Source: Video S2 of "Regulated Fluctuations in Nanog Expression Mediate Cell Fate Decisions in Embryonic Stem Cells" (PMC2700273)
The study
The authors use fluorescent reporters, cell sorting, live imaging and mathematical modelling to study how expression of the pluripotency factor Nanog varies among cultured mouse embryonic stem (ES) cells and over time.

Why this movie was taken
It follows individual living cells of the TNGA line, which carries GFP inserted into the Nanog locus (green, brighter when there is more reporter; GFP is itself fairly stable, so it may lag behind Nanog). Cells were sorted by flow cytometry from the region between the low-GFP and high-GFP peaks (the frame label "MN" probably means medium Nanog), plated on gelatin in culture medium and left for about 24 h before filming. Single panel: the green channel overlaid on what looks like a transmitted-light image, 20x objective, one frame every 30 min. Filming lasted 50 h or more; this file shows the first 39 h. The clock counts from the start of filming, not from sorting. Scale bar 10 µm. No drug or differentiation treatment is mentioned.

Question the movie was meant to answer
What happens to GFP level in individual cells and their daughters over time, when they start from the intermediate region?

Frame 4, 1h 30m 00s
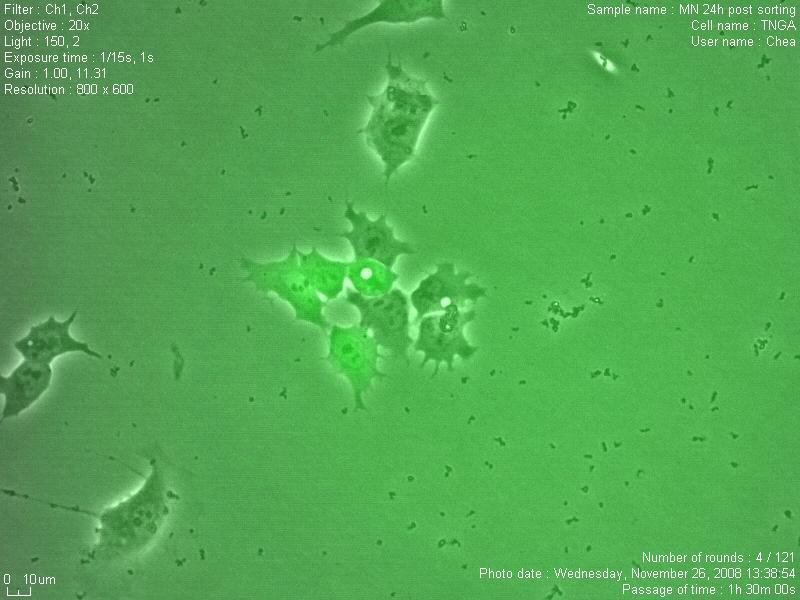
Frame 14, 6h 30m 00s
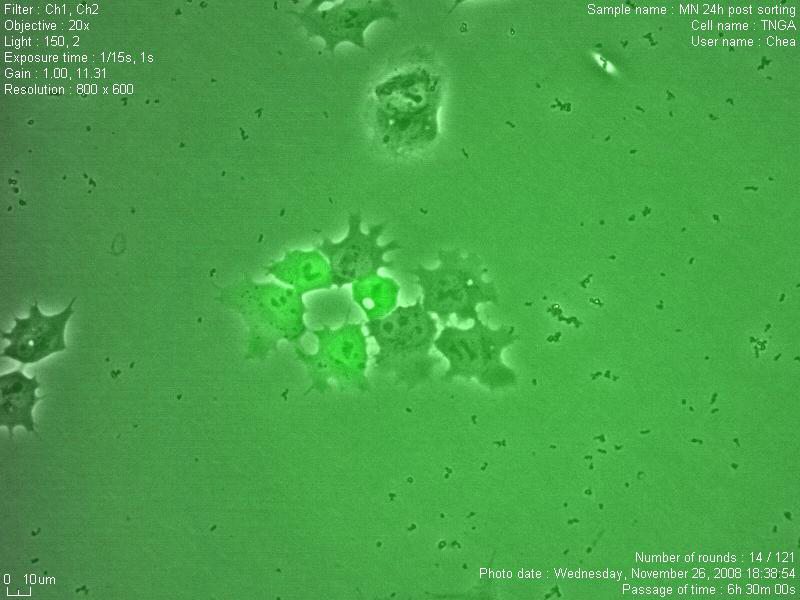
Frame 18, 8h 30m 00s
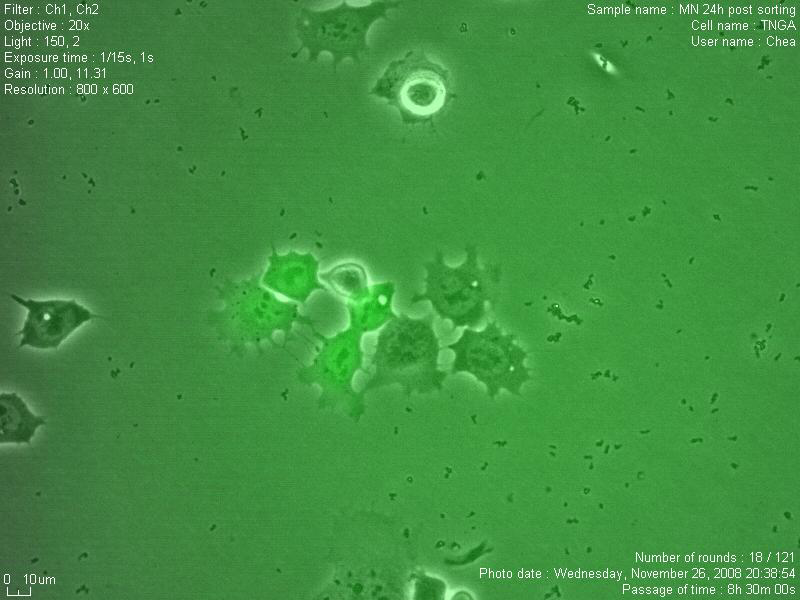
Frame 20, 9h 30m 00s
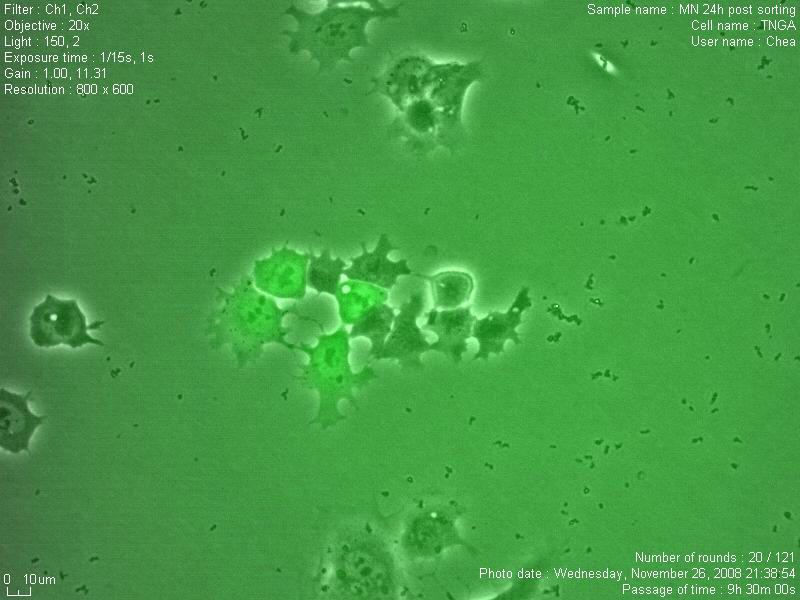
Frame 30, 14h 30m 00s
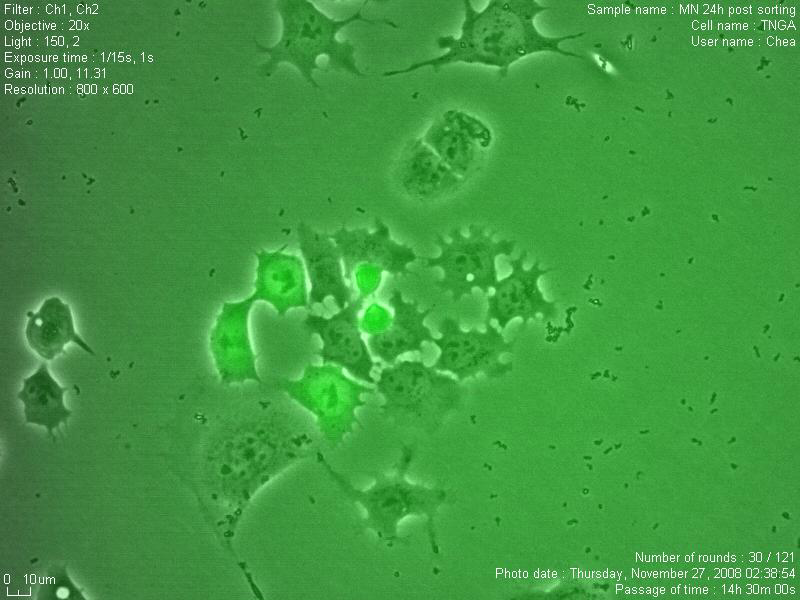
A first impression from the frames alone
An early sister difference comes one full cycle before the reporter split: the compact, slow-spreading, brightest sister founds the only branch that later rises. Frames: after the first division one sister flattens, while the other stays compact, carries a refractile spot and is brightest for hours. The notes put this down to thickness. It is her two daughters that rise from about 19 h, while her sister's daughters fade. The decision may therefore date from the first mother's division or from the compact sister's cycle, rather than arising after the second division. Inference: slow spreading, reduced adhesion or a small difference in Nanog activity could mark a later high-Nanog branch. Against this, the four granddaughters looked roughly level at 16 h 30 min, and there is only one family.

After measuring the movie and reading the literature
Compact early sister made no extra reporter
In one family of mouse stem cells, two sisters held and made the same amount of Nanog reporter for a whole cell cycle although one was slightly more compact, and their lines diverged measurably only after the next division; the paper already marks which sister founds the bright branch.

What cannot be tested comes first: whether compact sisters found bright branches in general. The movie has one informative first-sister pair, no volume marker and a stable GFP.

The finding says that one of two sisters born at about 1 h, compact and bright, was already different a full cycle before the Nanog reporter split.

The lineage is right. The right-hand sister C founds the bright pair, and only 1 of 4 GFP-positive clones rises: hers, at about +12 thousand units per hour against +0.5 for sister A's pair and slight falls in the other two. But the paper shows this: Figure 5B marks these two sisters with black and yellow arrows from 1 h, and the text calls their fates stochastic.

The early reporter difference is not there. The overlay adds GFP to the phase image, so subtraction recovers it. Summed over the cell, C/A has a median of 1.02-1.03 and a range of 0.87-1.11, and accumulation at 9-14 h is the same, in 6 of 6 segmentation settings. C's footprint is about 8% smaller and her light per area 9-22% higher, but only from 4 h; just after birth she is not brighter. A thicker cell would explain that; thickness is inferred. A difference below about 10% cannot be excluded, and C's total is slightly ahead in 15-17 of 24 frames.

The lines separate between about 17 and 19 h, after the second division: accumulation per cell rises in C's daughters and nearly stops in A's. C's daughters also divide late, after 22-23 h, but the rise comes first.

Does first-cycle behaviour predict the rise? Total and accumulation do not: B had 1.7 times C's GFP and the steepest slope, and both daughters faded. Shape is less clear, and this goes against my reading: small footprint and brightness per area rank with the later rise among 4 clones, and small early area with later fold change in 7 second-cycle cells (rho -0.86). These come from 4 families with touching outlines, so the p value is not independent evidence. A1, as compact as C1, changed only 1.16-fold. In Video S1 a riser began dimmer than 2 of 2 neighbours and looked spread, kinship unknown. Elsewhere, cell shape did not follow a Rex1 reporter, though easily detached cells carried more Nanog.

A silent bias set in C's cycle therefore remains possible, as does shared position in the colony; lineage memory in ES cells is already reported. What is left as new is small: equal reporter amount and accumulation in the marked sisters until their own divisions.

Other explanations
1. Reporter/Nanog activity differs between first sisters, 0.07. For: C's total up to 10% above A at 4-9.5 h. Against: equal totals, equal or lower slope over 4-14 h (1.1 vs 1.8 k/h).
2. Compact shape or low adhesion marks a later riser without early reporter change, 0.15. For: footprint ranking in 4 clones and rho -0.86 in 7 cells; readily detached ES cells carry more Nanog in PMC9149596. Against: A1, as compact and nearly as bright per area as C1 at 17 h (1258 vs 1410 px; 35.7 vs 39.3), changed only 1.16-fold versus 2.44; no Rex1-GFP/shape correlation in PMC9149596; S1 riser spread by eye. Only 4 families.
3. Silent bias set in C's cycle and inherited, hidden by stable GFP, 0.3 (can overlap with 2). For: both C daughters rise. Against: nothing positive measured before 14 h; shared surroundings do the same.
4. Change after the second division, by chance or contacts, 0.55. For: timing of the slope change. Against: both C daughters change together.
5. Longer cycle accumulates stable GFP, 0.1 as sole cause. C's daughters stay undivided about 22-23 h versus 16-17 h for A1, B and L lines; but the rise starts by 18-19 h, and A2 (about 20 h, identity at the end inferred) did not rise.
6. Display or segmentation artefact, below 0.05: same-frame ratios and 6 of 6 settings agree.

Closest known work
PMC2700273 (opened): nearest; same cells, same branch marked from 1 h. New beyond it: only the numbers showing equal sister GFP until the second division.
PMC5833898 (passages opened): Nanog-GFP mouse ES sisters are more alike than non-sisters in maintenance medium; warns that stable GFP and cell size affect intensity. Does not, in the passages read, link sister spreading to granddaughter fate.
PMC9149596 (passages opened): no correlation of Rex1-GFP with cell morphology (R -0.069), weak with volume (R 0.26); but readily detached cells have higher Nanog, which favours the adhesion idea. Cross-sectional, other reporter.
PMC8353490 (passages opened): ES lineages show memory and kin-dependent transitions; general form of the inherited-bias idea.
PMC5479053 (passages opened): limits of Nanog reporters. PMC3511357, PMC3602340: title and abstract opening only.

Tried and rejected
A first robustness run returned nothing; rerun on a crop as a check. 'Early brightness does not predict' was narrowed: it holds for total and accumulation, not for per-area mean or footprint, which do rank with the later rise. Automatic tracking merged C1 and C2 after frame 48 and A's late outline leaks at its border with C; pair totals and hand-seeded frames were used. Frame 40 L1/B1 and frame 62 C2 outlines leak slightly. Normalising to medium background gave the same answer. L2 leaves toward another colony and was omitted from the 7-cell test. Bright cells at 37-39 h overlap and round up; not quantified.

